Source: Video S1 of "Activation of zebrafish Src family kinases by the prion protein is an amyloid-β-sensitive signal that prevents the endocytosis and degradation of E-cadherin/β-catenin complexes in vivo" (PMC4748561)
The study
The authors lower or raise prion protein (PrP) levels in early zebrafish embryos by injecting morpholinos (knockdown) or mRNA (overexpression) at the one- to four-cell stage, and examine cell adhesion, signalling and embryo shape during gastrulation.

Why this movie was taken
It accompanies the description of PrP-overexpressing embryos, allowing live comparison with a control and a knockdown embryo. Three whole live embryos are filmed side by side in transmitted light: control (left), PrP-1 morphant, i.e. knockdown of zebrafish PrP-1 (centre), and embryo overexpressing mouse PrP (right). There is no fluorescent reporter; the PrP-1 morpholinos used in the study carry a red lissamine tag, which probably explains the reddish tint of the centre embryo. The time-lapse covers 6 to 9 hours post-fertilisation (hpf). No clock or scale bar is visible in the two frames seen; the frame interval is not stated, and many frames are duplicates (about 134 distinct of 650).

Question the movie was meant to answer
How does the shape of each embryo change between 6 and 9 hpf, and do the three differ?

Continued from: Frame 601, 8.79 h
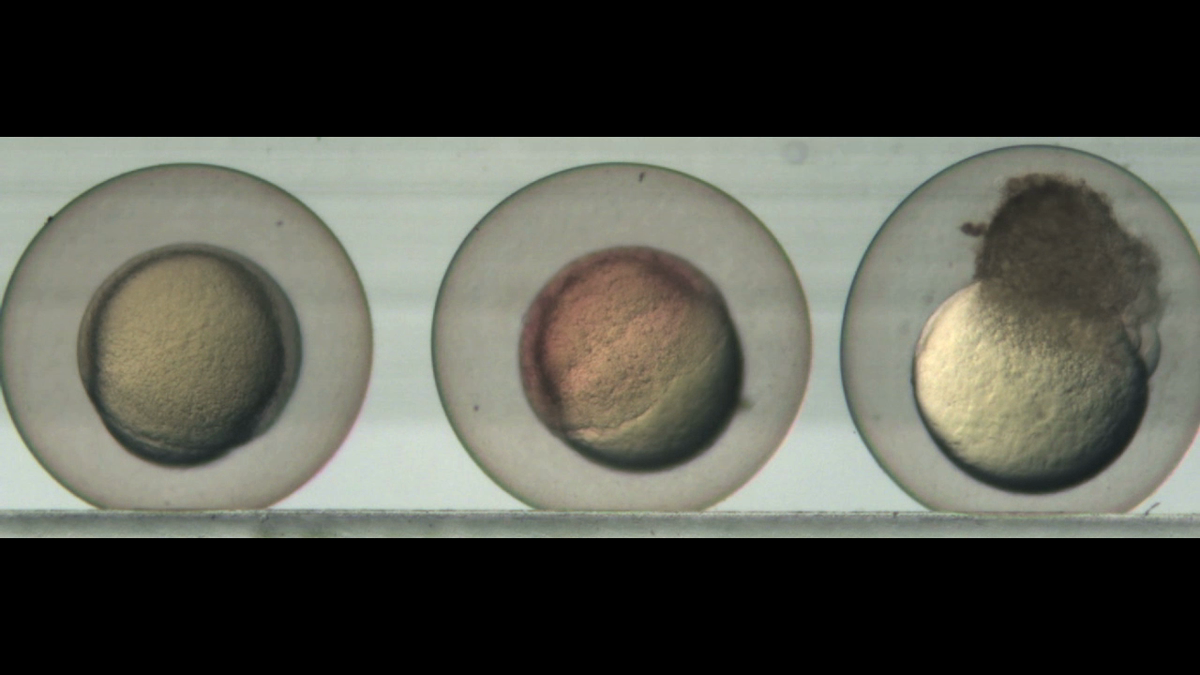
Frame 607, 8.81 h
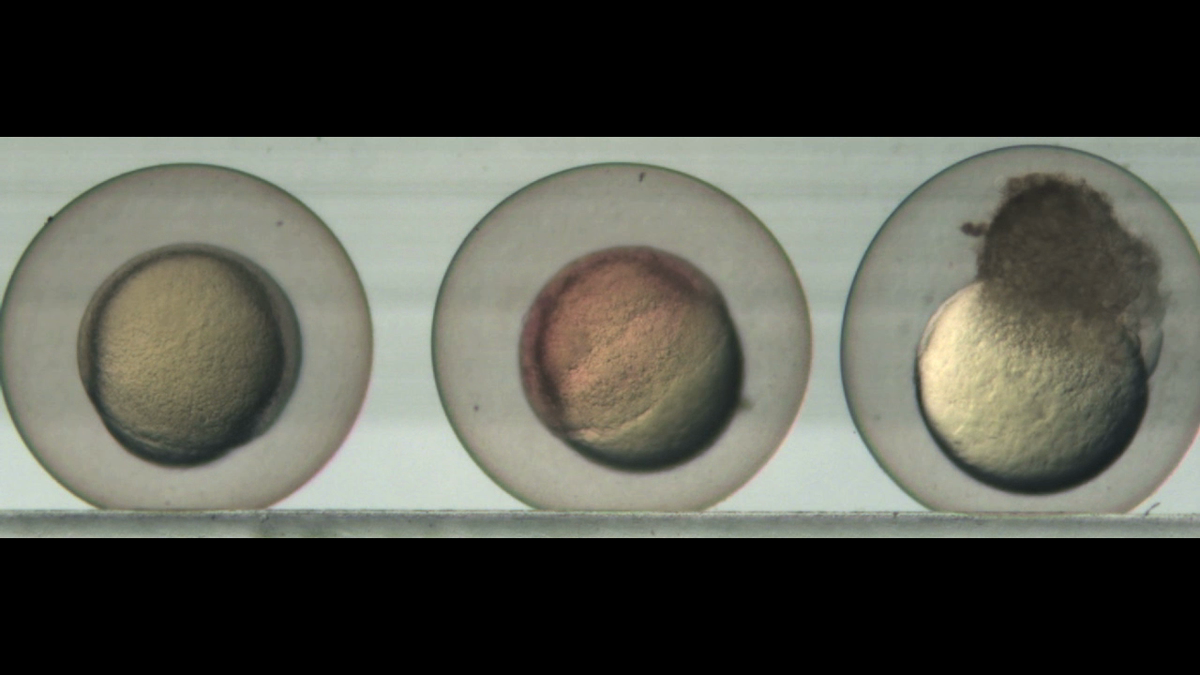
The mouse PrP embryo's yolk cell begins to give way at one place. Over this further minute or so its flank opposite the rough one, under the persisting thin layer, pulls inward by about 1% of the yolk's width, after staying fixed over the preceding minutes; the rest of the outline shifts less. No yolk is seen outside yet. Either the cortex there is failing or tension is drawing it in; the round outline alone cannot tell how much tension or pressure remains. The expelled clump keeps its size and attachment. On the other side the clear blister bows out a little more and its lobes look less sharply divided, perhaps because they are merging, though that difference is close to flicker.

The control's and morphant's margins do not move measurably, as expected for epiboly over so short an interval; the morphant's margin remains slanted and well behind the control's.

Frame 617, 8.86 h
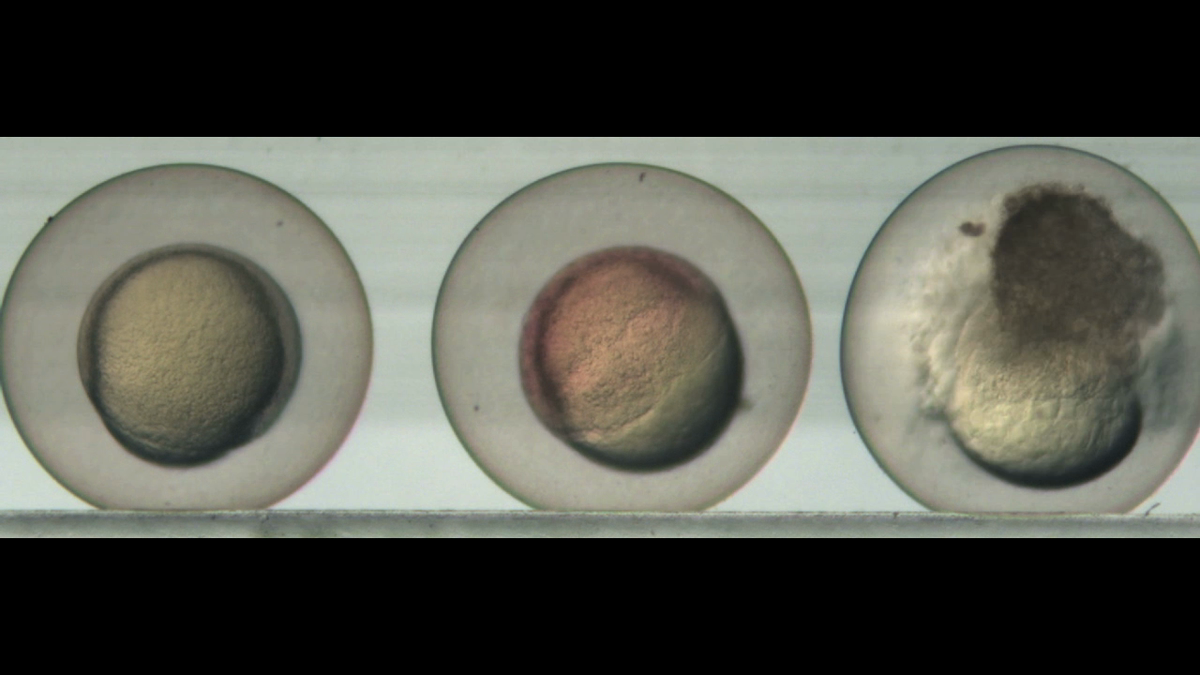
The mouse PrP embryo's yolk cell ruptures, ending any chance of epiboly. Pale yolk first spills from the flank that had just begun to draw in, where the thin layer had held, then within about another minute spreads as a granular cloud, with more material emerging on the rough side. The yolk shrinks, its upper flanks cave in, and the expelled clump sinks slightly with it. Its surface puckers down to a sharp boundary, below which the vegetal yolk stays smoother and rounded, so the cortex probably fails first on the animal side.

The yolk collapses within about a minute of the first spill, so its contents were probably under pressure inside a weakened cortex. In *betty boop* mutants, precocious constriction at the blastoderm margin, attributed to F-actin in the yolk cell, bursts the yolk at 50% epiboly (PMC2652113). That could apply here, though no such ring is resolved, and a dying or injection-damaged membrane could also give way.

The control and morphant do not visibly change, so the rupture is confined to this embryo.

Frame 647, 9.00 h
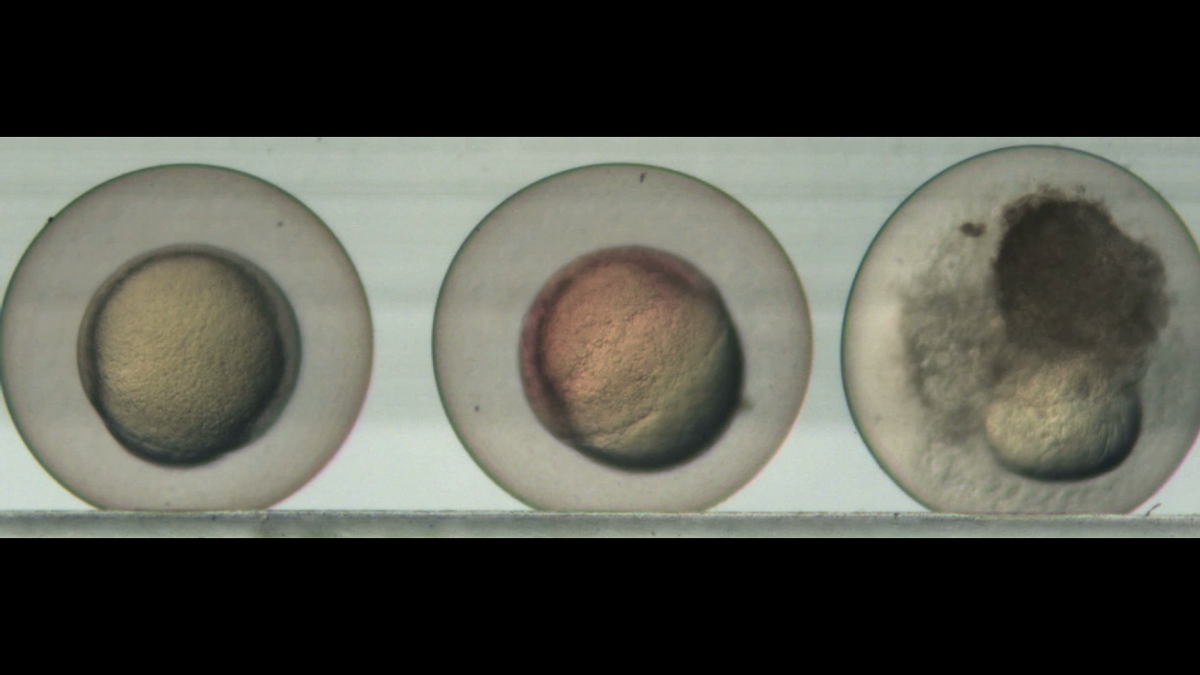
The mouse PrP embryo's yolk cell drains and its remnant rounds up. Shrinkage is fastest in the first three minutes or so, then slows, as expected when internal pressure falls, though a partly closing breach would look similar. The flank beside the spilled cloud draws in while the opposite flank stays nearly fixed, so most yolk probably leaves on that one side. The puckered animal part collapses toward the smoother vegetal part, leaving a smaller ball. Residual cortical actomyosin could be contracting around the wound, but passive surface tension in viscous yolk would also round it.

The spilled yolk turns from pale to dense, grey and granular as it spreads inside the chorion. Yolk proteins probably precipitate in the dilute perivitelline fluid and scatter light. The expelled clump barely moves and stays joined to the remnant.

The control and morphant advance too little to see: the control's margin is far advanced, while the morphant's remains slanted and behind. The morphant turns about 3 degrees more, bringing its turn since the start of filming to about 40 degrees and accounting for most of that slant. Filming thus ends with normal, delayed and failed epiboly, one embryo each.

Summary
In a normal zebrafish gastrula, deep cells intercalate and the blastoderm spreads over the yolk cell together with the enveloping layer, pulled partly by yolk-cell actomyosin. Cell adhesion must transmit this force while still allowing neighbour exchange. The control does this steadily: its margin lies near the equator at 6.00 h, passes it by 6.42 h and covers most of the yolk, roughly 85%, by 9.00 h, while a one-sided thickening lengthens, probably the shield and early axis.

The PrP-1 morphant starts with a thick cap over a shallow yolk dome. By 6.42 h it is doming and thinning, then it spreads slowly and covers roughly two thirds of the yolk at 9.00 h. The whole embryo turns by about 40 degrees meanwhile, which makes its margin look slanted.

The mouse PrP embryo starts lopsided and accumulates a heap of cells outside its surface by 6.82 h. Its deep cells withdraw from one flank around 7.21 h and are pushed out as a clump that is large by 7.61 h and keeps broadening until about 8.4 h. The yolk cell rounds up by 8.79 h, draws in on one flank at 8.81 h, ruptures there at about 8.83 h and drains by 9.00 h.

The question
The movie answers this clearly for these three embryos, but only partly for PrP function. The control changes from a half-covered yolk to a nearly enclosed one (6.00, 7.61, 9.00 h). The morphant changes in the same order but late (6.00, 6.42, 8.79 h), so its epiboly is delayed rather than arrested within the filming period, although other work describes PrP-1 knockdown as lethal gastrulation arrest (PMC3729945). The mouse PrP embryo diverges in kind: it loses its blastoderm (from 7.21 h), then its yolk (8.83 h). Its early lopsidedness matches the asymmetric epiboly reported for most PrP-overexpressing embryos at 6 hpf (PMC3729945); the later bursting cannot be called typical from one embryo. With one embryo per condition, no rescue and no injection control, the movie cannot separate PrP effects from injection damage or toxicity, and it does not show adhesion or signalling directly.

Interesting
1. The mouse PrP embryo expels its blastoderm largely as a coherent clump. Deep cells may keep their mutual adhesion but lose attachment to the enveloping layer or yolk cell. Confidence is moderate for coherence and low for cause, since dying cells also aggregate. Test: membrane and E-cadherin imaging with a death marker, alongside embryos injected with control mRNA.

2. Its yolk cell stays intact for about an hour and a half after bulk extrusion begins. One flank, the one that had kept its thin layer, then pulls in about a minute before yolk spills there. Tension or membrane weakness may build in an unsupported cortex. Confidence is high for the sequence, low for the mechanism. Test: image actin and myosin, measure recoil after laser cuts, and apply mild myosin inhibition; delayed rupture would support tension.

3. The morphant's margin slants by 8.79 h mainly because the embryo turns: cap and yolk surface rotate together, and the margin is nearly level about the embryo's own axis. A smaller step at 7.61 h, which smooths by 8.40 h, remains after the turn is discounted and may reflect uneven intercalation, perhaps through mosaic knockdown. Confidence is high for the turn, low for the cause of the step. Test: map lissamine against cell tracks by light-sheet imaging in mounted embryos, with morpholino-resistant rescue and genetic mutants.

